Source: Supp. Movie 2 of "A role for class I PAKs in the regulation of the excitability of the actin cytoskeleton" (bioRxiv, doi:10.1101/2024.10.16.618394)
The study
The authors block the kinase activity of class I p21-activated kinases (PAKs), with small-molecule inhibitors or by expressing mutant PAK constructs, and examine the actin cytoskeleton and cell shape, mainly in mouse embryonic fibroblasts (MEFs).

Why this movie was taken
It follows actin in a living MEF before and after addition of G5555, an ATP-competitive PAK kinase inhibitor (10 µM for inhibitors in the methods), added to the dish during imaging. The cell transiently expresses mApple-LifeAct, which labels filamentous actin; it is shown in greyscale, brighter meaning more label. Single panel, widefield fluorescence; the methods say cells were on fibronectin-coated glass at 37 °C. The printed clock runs from 0 to 198 min over 207 frames, so roughly 1 min per frame (interval not stated; some frames may be repeats). The text does not give the time of drug addition. Scale bar 10 µm.

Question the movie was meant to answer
Do the cell's shape, edge and actin organisation differ before and after the inhibitor is added, and if so, how and when?

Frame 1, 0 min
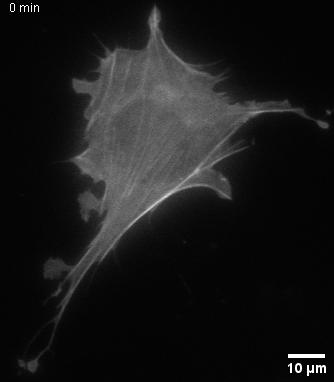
This mouse fibroblast is held in a tug-of-war between actin polymerisation, which pushes its edge out, and myosin-driven contraction, which pulls inward against adhesions to fibronectin. In other work, Rac and Cdc42 drive protrusion and also activate class I PAKs, which tune filament turnover (through LIMK and cofilin), myosin activity and adhesion turnover. G5555 blocks PAK catalysis but leaves the protein in place, so the test is whether kinase activity restrains or supports this balance.

The cell, presumably still untreated, is spread and under tension. LifeAct marks fine, roughly parallel stress fibres running along the body into a long, tapering tail. A thick actin bundle borders the flank leading into that tail, and the edges bow inward between pointed corners, as expected when contractile cables span separate anchor points. Thin spikes at the margin could be filopodia or retraction fibres; a single frame cannot tell which.

Protrusion is local: small, thin fans, some on narrow stalks, extend from one side of the body and tail, with another on the opposite flank. Their faint, even label suggests lamellipodial meshwork without thick bundles. No broad leading edge dominates, so the cell has no obvious direction of travel. Whether these fans grow or retract is the baseline to watch.

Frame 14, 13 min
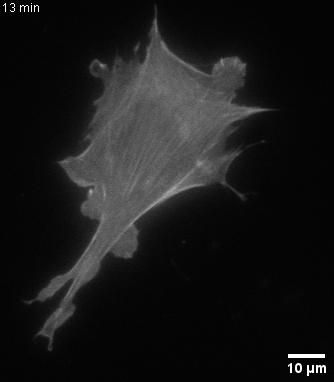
The cell is protruding and retracting in short local bursts, so this baseline, presumably still before drug, is busy but undirected. The fan beside the flank cable spreads until about 6-7 min, then withdraws. By 11–13 min its margin bows inward between thin strands, so at least these spikes are retraction fibres still held by adhesions. The side arm likewise fans out by 4 min, then narrows and shortens to a spike, while a new ruffled fan with a LifeAct-rich rim opens nearby. Fans also come and go along the tail, which forks as its tip draws in by several micrometres.

Such minute-scale cycling probably reflects brief Rac-driven Arp2/3 assembly on adhesions too weak to hold, then myosin pull. The central stress fibres and flank cable persist, though fibres along the opposite margin become less distinct, so most turnover is peripheral. The whole cell dims to about half at 2 min and again at 4 min, with full signal at 3 min, which is too fast and uniform to be actin loss and is probably optical.

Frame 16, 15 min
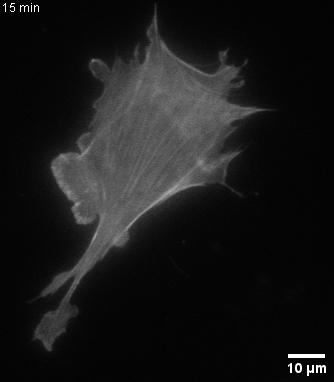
The fibroblast has put its strongest push on the flank opposite the thick cable. There, a pointed corner blunts by 14 min, and by 15 min the inward-bowed edge below it has filled out by roughly 4 µm, joining the small neighbouring fan in one lobed sheet. Its LifeAct-rich rim over a fainter interior fits a lamellipodium with fresh, probably Arp2/3-nucleated, filaments at the membrane. The end of the tail also widens into a fan.

Elsewhere the cell withdraws. The ruffled fan at the far shoulder turns ragged, then shrinks to knobbed strands, which fits membrane pulling back while a few adhesions still hold. The fan beside the tail shrinks too, and the side arm narrows.

Opposite behaviour within two minutes argues for local control of protrusion, not a cell-wide switch. The central stress fibres and flank cable persist through a brief, probably optical, dimming. The larger sheet could be another baseline burst or an early drug effect; whether it lasts will help to tell.

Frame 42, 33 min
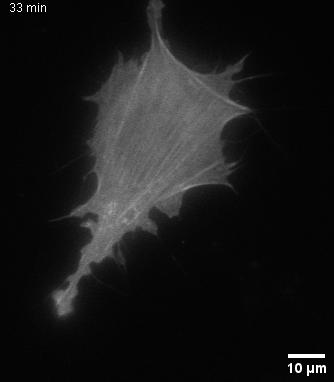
The caption marks G5555 addition between 24 and 25 min, so the large sheet in my last note was baseline: it was widest at about 16–17 min, turned ragged at 18 min and had withdrawn to a smooth, cable-like edge by 21 min, before drug.

By the first view after addition, the fibroblast has lost its rounded fans at the shoulder, leaving pointed remnants and long, thin strands, probably retraction fibres where adhesions held. The side arm briefly grows by about 6 µm, then shrinks to a point by 33 min, and the edge between arm and flank bows deeply inward. Spread area falls by about 6% from 24 to 33 min, so contraction still works. At the tail, the tip draws in about 7 µm by 33 min, while small, ragged fans sprout along its base. The flank cable there becomes indistinct, with LifeAct clusters and a small ring appearing; these could be new actin assemblies or folded membrane. Central stress fibres look fainter but survive.

Losing PAK activity may loosen bundles locally and free edge protrusion, but disturbance from adding drug could also trigger early retraction, and the addition step may hide a minute or two. Persistence will discriminate.

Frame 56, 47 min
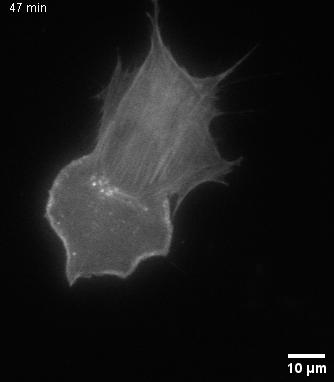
The fibroblast replaces its contractile tail with one broad protrusion, far larger than any baseline fan. At 35 min LifeAct-rich puncta ring a patch about 12-14 µm wide at the tail base, so the small ring in my last note was probably new actin assembly. By 38 min the outer front has met the membrane and the cell bulges into a sheet about 27 µm wide; growth then slows, reaching about 33 µm by 47 min. The sheet overruns the tail by 42 min, and the last fibre inside it fades.

This looks like a self-spreading, probably Rac- and Arp2/3-driven actin wave, or an expanding podosome-like rosette, that dismantles bundles as it passes and becomes a lamellipodium at the edge. In other work, circular dorsal ruffle fronts likewise consist of fast-turnover actin clusters around an interior depleted of stress fibres (PMC5481797). Here the inner front stalls where stress fibres persist, leaving clustered puncta and a thin transverse bundle.

The opposite shoulder loses its pointed corner by 45 min and draws in, so contraction continues there. Lost PAK kinase activity may have removed a brake on protrusion, but strong PAK inhibition with another drug froze protrusion in breast cancer cells (PMC4802415), and a single cell cannot settle the cause.

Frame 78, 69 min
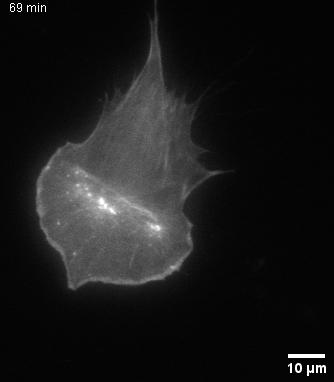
The fibroblast has turned its burst of protrusion into a stable front and is reorganising around it. The sheet widens only from about 34 to 42 µm, mostly sideways, while its notched margin fills into a smooth arc with a LifeAct-rich rim. It has now lasted over 30 min since it emerged, whereas the largest baseline sheet came and went within about 10 min, so transient disturbance from adding drug looks less likely as its cause.

Behind the front, scattered actin puncta condense into a dense bar by 51 min. A second cluster forms toward the other flank by 62 min, with transverse bundles between them and faint radial fibres reaching toward the edge. Retrograde flow and myosin probably gather filaments where lamella meets body, so bundling can still occur without PAK activity.

Stress fibres in the body fade, most clearly after 58 min; bleaching may contribute, but actin is probably also redistributing. The body narrows, its far arm withdraws by about 15 µm leaving thin strands, and the end opposite the sheet tapers like a trailing rear. The old tail end has become the front.

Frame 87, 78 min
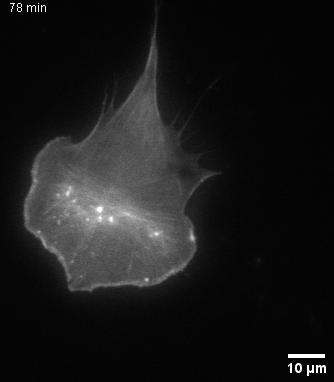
The fibroblast deepens its new front-rear polarity while breaking up the actin it had gathered behind the front. The dense LifeAct bar holds until 70 min, then by 72 min disperses into small puncta within a hazy meshwork. By 78 min a few compact, round foci remain, and the nearby transverse bundles have loosened into a broader band of fine fibres. The bar I described as condensed was therefore a short-lived assembly. Fast actin turnover with weak crosslinking could explain this; the foci could be podosome-like cores or actin on internalised membrane, and LifeAct alone cannot separate them.

The sheet widens from about 42 to 46 µm, nearly all on one flank, while its outermost front barely moves, so assembly there is probably nearly balanced by retrograde flow.

The last distinct stress fibre along the body fades by about 74 min. The rear still narrows as its shoulder pulls in, exposing long retraction fibres, so contraction continues with few thick bundles visible.

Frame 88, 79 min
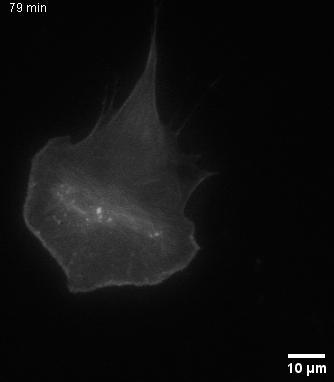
The fibroblast keeps its front-rear shape over this minute while the actin foci behind the front continue to turn over. Label drops to roughly half across the whole cell at once, including the rim, rear and retraction fibres. That is too uniform and abrupt for actin disassembly and is probably a change in illumination or exposure, so brightness alone cannot be read as filament loss here.

Changes in pattern are more trustworthy, because fine detail stays as sharp as a minute earlier. The compact foci near one flank give way to a loose group of small puncta, with a short bundle now running from them toward the central foci, which persist but look less round. This minute-scale remodelling fits dynamic actin assemblies better than stable aggregates.

At the edge, one side of the sheet pushes out by about 1 µm into a blunt corner, while the rest of the front barely moves. The LifeAct-rich rim remains continuous, so the lamellipodium is probably still assembling actin, with little net advance.

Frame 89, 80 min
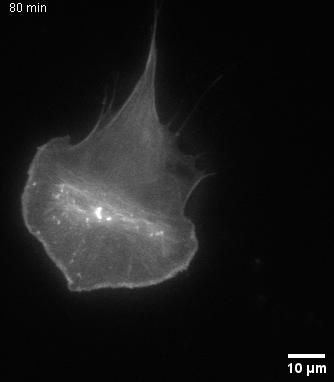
The fibroblast's actin network is largely intact: LifeAct signal recovers across the whole cell within a minute, far too uniformly for new assembly. That supports an optical cause for the dip at 79 min. With contrast restored, the transverse zone resolves into several fine, roughly parallel fibres between the flank clusters, so the short bundle I described was probably part of this band, dimly seen. Faint radial fibres reach toward the front, and fine fibres still converge into the rear, so the body keeps some aligned actin despite losing its thick stress fibres.

The main foci stay in place, while the central ones now form a curved bar, perhaps by merging. Their position where lamellipodium meets body fits a site where retrograde flow gathers filaments.

An angular corner on one flank rounds off, and the opposite flank moves out by roughly half a micrometre. The sheet is adjusting its margin locally, without clear net advance.

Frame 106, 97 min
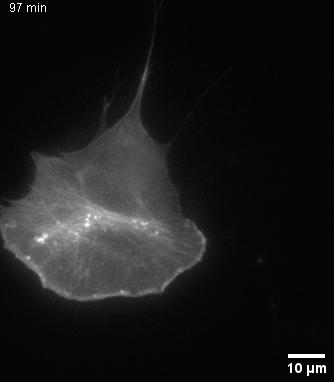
The fibroblast keeps extending its front while myosin-type pulling reappears on one flank, so losing PAK kinase activity has not abolished contraction. From 80 to 91 min the lamellipodium stays smooth and LifeAct-rimmed. Its outermost edge gains roughly 2.5 µm by 97 min, the first clear net advance since 69 min, and the sheet widens to at least 55 µm. Behind it, the last side webs withdraw by about 91 min and the body tapers abruptly into a thin tail, as if drawn forward against a rear anchor.

After 91 min one flank flips: it loses its rim and by 97 min caves in by about 6 µm between two pointed corners, with fine spikes probably marking held adhesions. Meanwhile the parallel transverse fibres gather into a tighter bundle that splays toward this flank, which suggests tension is pulling in the edge there.

The large central focus breaks into puncta by 94 min, and a new cluster forms nearer the front, again favouring dynamic assemblies over stable aggregates.

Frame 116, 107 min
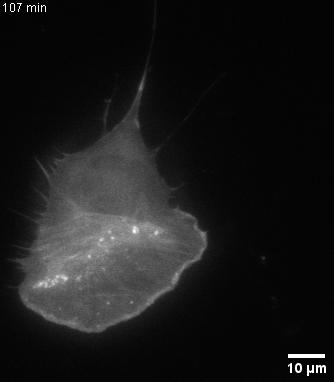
The fibroblast is steering: it pushes its front out obliquely while pulling in the flank that had begun to cave in. The leading edge advances about 8–9 µm, fastest between about 100 and 104 min, on the side nearest that flank, while the other side barely advances. This is a real forward surge, unlike the earlier, mainly sideways spreading, and fits local, probably Arp2/3-driven assembly outrunning retrograde flow.

The retracting flank draws in by up to 10 µm, losing both pointed corners and leaving a row of long, fine retraction fibres where adhesions held. The tight transverse bundle loosens into parallel fine fibres running toward this flank. Contraction through a fine network, probably myosin-driven, could therefore move the edge without thick stress fibres.

The actin foci turn with the front: the flank cluster shifts forward by over 10 µm, dispersing at 104 min and regrouping by 107 min. This suggests repeated reassembly at the lamellipodium's back boundary, not cargo carried rearward. The tail stays anchored, so the cell elongates.

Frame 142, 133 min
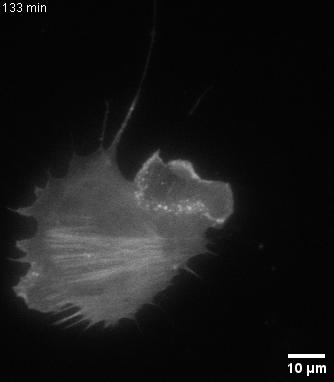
The fibroblast abandons its front and carries protrusion round its margin to beside the tail. From 107 to 120 min the belt of actin foci closes on the leading edge, narrowing the lamellipodium from more than 10 µm to about 2-3 µm along the outermost front. Once the belt arrives, that front fails: by 124 min only a blunt lobe remains, which condenses into a LifeAct-dense knot at 127 min and is gone by about 131 min, leaving a spiky, retracting margin. The sheet along the adjoining flank survives and migrates, and by 133 min it is a LifeAct-rimmed lobe about 27 µm wide with foci along its inner border.

This looks like a travelling, probably Rac- and Arp2/3-driven excitable wave, the foci marking its back boundary and a zone behind that temporarily resists protrusion. The front I called stable was therefore long-lived but not fixed.

Where the sheet has passed, fine transverse fibres thicken into parallel bundles, clear by about 121 min and ending near the retraction spikes. Bundling and contraction can therefore recover, presumably with G5555 still present; PAK inhibition does not simply abolish them. At the rear, a long retraction fibre parts from the body between 111 and 112 min and leaves a remnant on the substrate.

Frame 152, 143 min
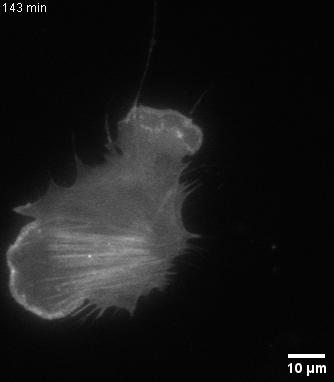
The fibroblast now runs two protrusive fronts at once, so protrusion is still controlled locally. The sheet beside the tail first contracts from about 27 to 20 µm wide by 135 min, as the foci cut across it and the excluded corner loses its rim. It then travels tailward, advancing its edge roughly 12 µm and engulfing the tail base by 143 min. Foci reassemble along its back throughout, strengthening the travelling-wave reading. The flank it leaves caves in by over 10 µm, exposing retraction fibres beside a new oblique bundle, so contraction still follows the wave.

Across the cell, the spiky margin with a few puncta at 133 min gains a rim by 135 min and becomes a smooth lamellipodium about 26 µm wide. It emerges just where the parallel bundles end, and these persist. Thick bundles therefore do not exclude protrusion here, unlike the fibres lost earlier. This probably reflects a second Rac-Arp2/3 burst in recovered cortex, though new adhesions could also trigger it.

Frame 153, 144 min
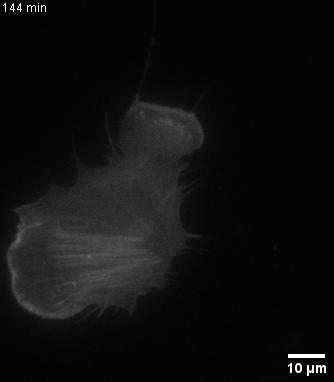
The fibroblast keeps feeding both fronts, mainly by filling concave gaps in its margin. At the larger front, a thin web closes the cleft beside the pointed corner, up to about 5 µm deep, leaving the former LifeAct-rich rim as an arc inside the new margin. Branched actin probably pushed membrane between two held points. The opposite end of this sheet spreads about 2 µm over neighbouring retraction fibres, while its outermost edge barely moves.

The tail-side front straightens its scalloped edge and gains about 1-1.5 µm. Its chain of foci breaks into a row of small puncta plus a tiny ring, so these assemblies turn over within a minute even as the sheet advances.

The parallel bundles stay in place. LifeAct dims across the whole cell at once, as at 79 min, so this is probably optical rather than actin loss.

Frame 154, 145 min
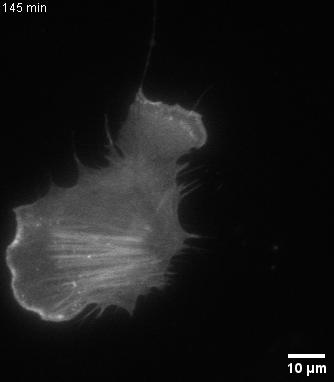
The fibroblast converts the web it laid across its cleft into working lamellipodium. The former rim, left as an internal arc at 144 min, is gone within a minute apart from a few puncta, and a continuous LifeAct-rich rim now lines the new margin up to the pointed corner. Assembly has probably moved to the new membrane edge while the stranded network was taken apart, so actin turnover stays fast with PAK kinase presumably still blocked. The rest of this front gains at most about half a micrometre.

The tail-side front draws a cone of LifeAct-rich cytoplasm about 3 µm along the tail, while the edge beside it turns scalloped and gains under 1 µm. Its tiny ring disappears, and the foci regroup as an oblique band nearer the far corner, again fitting repeated reassembly.

The parallel bundles hold their positions as signal returns across the whole cell, supporting an optical cause for the dimming at 144 min.

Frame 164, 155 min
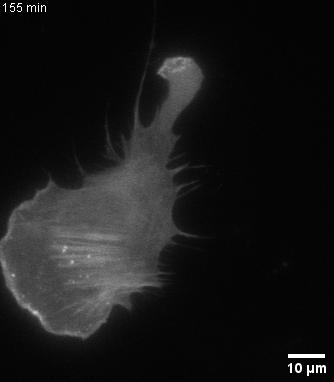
The fibroblast turns its tail-side front into a narrow arm while widening the opposite one, so two competing fronts now stretch it. Protrusion shrinks from an 18 µm edge to a cap about 11 µm wide by 150 min, then advances about 12 µm in all, fastest between 148 and 152 min. The flanks behind the cap cave in, leaving a smooth neck about 4-5 µm wide, and the cone on the tail recedes by 8-9 µm. The tail-base engulfment I described was therefore temporary. Actin foci form a ring just behind the rim at 147 min and keep regrouping within the cap, which probably confines Rac-Arp2/3 activity to the tip while myosin squeezes the sides.

The larger lamellipodium smooths out its corner and spreads from roughly 33 to 42 µm. Behind it, the parallel bundles shorten and become fewer, with new puncta among them, while the opposite margin draws in by up to 4 µm. The recovered bundles are thus only semi-stable; this fits turnover or release of their anchorage, though dimming may exaggerate it.

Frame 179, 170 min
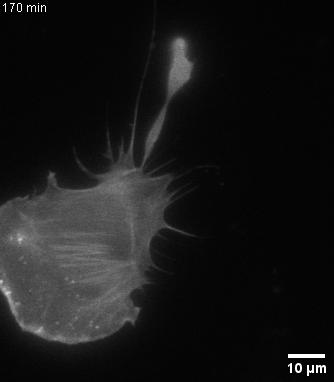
The fibroblast's two fronts are no longer evenly matched: the body follows the large lamellipodium while the arm is stretched to a thread. The arm's tip advances about 6 µm by 168 min, with a LifeAct-rich crown strongest around 160-165 min, but the body margin at its root withdraws about 11 µm. The neck thins, then by 165-170 min becomes two swellings joined by a strand under 1 µm wide. This beading probably reflects tension and squeezing on a neck with little supporting actin. Afterwards the crown fades and the tip rounds and slips back slightly, suggesting that protrusion is failing, though the arm stays attached.

The larger front wraps about 7 µm around the adjoining flank, mostly by 165 min, then ends in a ragged corner; a new punctate cluster forms behind its outer side, which now leaves the field. The parallel bundles become finer, while an arc forms at the arm's root and another bundle runs across the body's rear. Contractile actin is therefore probably being rebuilt at the rear rather than simply lost.

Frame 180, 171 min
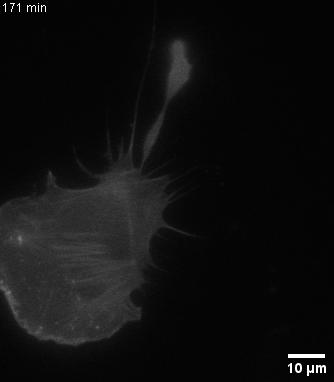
The fibroblast keeps repairing its large front while the stretched arm gives up a little more ground. At the ragged corner, lamellipodium fills the small concave gap between two points, squaring off the margin within a minute. This resembles the web that closed the cleft at 144 min, so branched actin probably still pushes membrane out between held points. The outermost front gains at most about half a micrometre.

The arm's tip slips back by roughly the same amount and loses its rounded, LifeAct-rich end, which fits failing protrusion, but the beaded neck neither breaks nor visibly thins. Behind the front, the punctate cluster tightens toward one focus and several scattered puncta fade or shift, consistent with continued turnover.

The parallel bundles, rear arc and retraction fibres hold their positions. Label falls across the whole cell and arm at once, as in earlier dips, so this is probably optical, and fading of the faintest puncta is uncertain.

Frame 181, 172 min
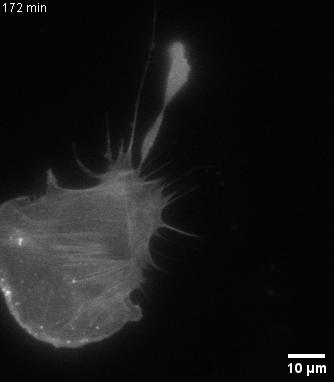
The fibroblast keeps moving body and front away from the arm, with a small gain at the front and a small loss at the rear. The outermost front advances by slightly under 1 µm, while the pointed rear corner near the arm's root draws in by roughly 1.5 µm and leaves fine retraction fibres. Assembly at the front and contraction behind therefore still run together.

The corner squared off at 171 min becomes a rounded lobe with a thin LifeAct-rich rim, curling beside a notch that stays open. The repair was therefore only partial; branched actin probably pushes the lobe out while adhesion or tension holds the notch.

LifeAct signal returns across the whole cell, supporting an optical cause for the last dip. Parallel bundles and the rear bundle persist, and a compact punctum now stands out at the end of an oblique fibre, perhaps a fibre-end assembly, though sharper focus could reveal it. The arm's tip slips back another half micrometre, but its beaded neck stays continuous.

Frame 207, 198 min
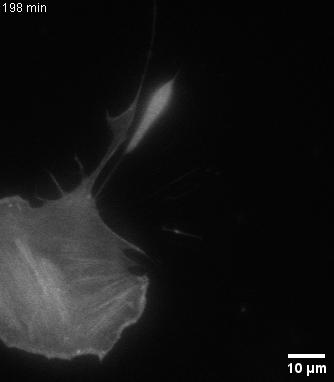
The fibroblast hauls its rear after its front and rebuilds contractile bundles, with G5555 presumably still present. Between 185 and 189 min the rear flank pulls off its retraction fibres, leaving a LifeAct-positive strand on the substrate from 187 min. The margin snaps into a smooth concave arc, roughly 15-17 µm further in by 198 min than at 172 min, so tension probably tore membrane from adhesions that failed to release. The arm's tip slips back about 10 µm and its near swelling empties toward the body by about 191 min, but a thread still holds it. Beside the arm, a thin web of membrane opens along the old tail thread from about 180 min.

At the front, the bright focus spreads into a punctate band by 181-185 min, then becomes a bundle about 25 µm long by 198 min, while most puncta vanish. Foci material is probably compacted by myosin into arc-like bundles. The notch persists until about 193 min, then closes behind a LifeAct-rich rim by 195 min.

Compared with baseline's brief fans, the treated cell makes larger, longer-lived, travelling fronts. PAK kinase activity may normally restrain them, though one cell without a vehicle control cannot prove it.

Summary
The fibroblast balances actin assembly, which pushes its edge out, against contraction, probably myosin-driven, which pulls on adhesions. At baseline (0-24 min) it is angular, with long parallel stress fibres, a thick flank cable and a tapering tail. Small fans come and go within about 10 min.

The caption marks G5555 addition between 24 and 25 min. The fans withdraw, and from 35-47 min a ring of LifeAct puncta at the tail base expands into a sheet about 33 µm wide that overruns the tail. By 69 min a smooth, rimmed front leads a tapering body, and by 74 min the last distinct body stress fibre has faded.

The front surges at 97-107 min, then fails as the belt of foci reaches it. Protrusion travels round the margin, and from 135 min two fronts compete. Parallel bundles reappear by about 121 min. By 198 min the larger front has won, the rear has torn free of its retraction fibres, and a new thick bundle has formed.

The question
Partly answered. The cell clearly differs before and after addition. Its bowed edges, spikes and brief fans (0-24 min) give way to broad, LifeAct-rimmed lamellipodia that last tens of minutes (38-120 min). The outline becomes smoother and more compact while spread area hardly changes (about 2250 µm² before, 2200 µm² at 69 min), so the cell redistributes its edge rather than spreading more. Long stress fibres fade between about 33 and 74 min, while foci gather behind the front (69, 107 min). The change begins within roughly 10 min of addition: puncta at 32-33 min, a clear ring at 35 min. Contraction and bundling are not abolished: flanks cave in at 97 min, and bundles return from about 121 min and at 198 min.

The cause is less certain. This is one cell, without vehicle control or washout, and its baseline was short and already active. Other movies of the study make a drug effect more likely: a second cell forms travelling actin waves after G5555, and a cell carrying a PAK1 construct labelled dKin, presumably kinase-dead, also makes LifeAct rings. The route is open. In breast cancer cells, strong PAK inhibition with IPA-3 froze protrusion and favoured contraction (PMC4802415), so simple release of Rac cannot be assumed. Single-frame dips to about half brightness are probably optical and limit brightness comparisons.

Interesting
1. The actin foci track the lamellipodium's back boundary, and the front fails when they reach it (107-124 min). They could mark a contractile or refractory zone, be podosome-like, or resemble the actin clusters of circular dorsal ruffle fronts, which enclose an interior without stress fibres (PMC5481797). I am fairly sure of the association, unsure of identity or cause. Test: image cortactin, vinculin, myosin II and a Rac sensor together in living cells; inhibit Arp2/3 acutely.

2. Parallel bundles return by about 121 min after the early loss, where the sheet has passed. The wave may leave cortex that rebundles, the cell may compensate through ROCK, or the drug may lose effect. The recovery is clear, the reason a guess. Test: follow phospho-PAK substrates over time, re-dose, and add a ROCK inhibitor.

3. The rear releases poorly: a retraction fibre is left behind at 112 min, a thread holds the arm, and the flank leaves a LifeAct-positive strand (185-198 min). PAK activity may aid adhesion disassembly; in CHO cells the PAK inhibitor IPA-3 slowed paxillin exchange at adhesions (PMC6686007). But retraction fibres also occur at baseline, so confidence is low. Test: measure paxillin lifetimes and rear release in many cells, with vehicle and kinase-dead PAK.

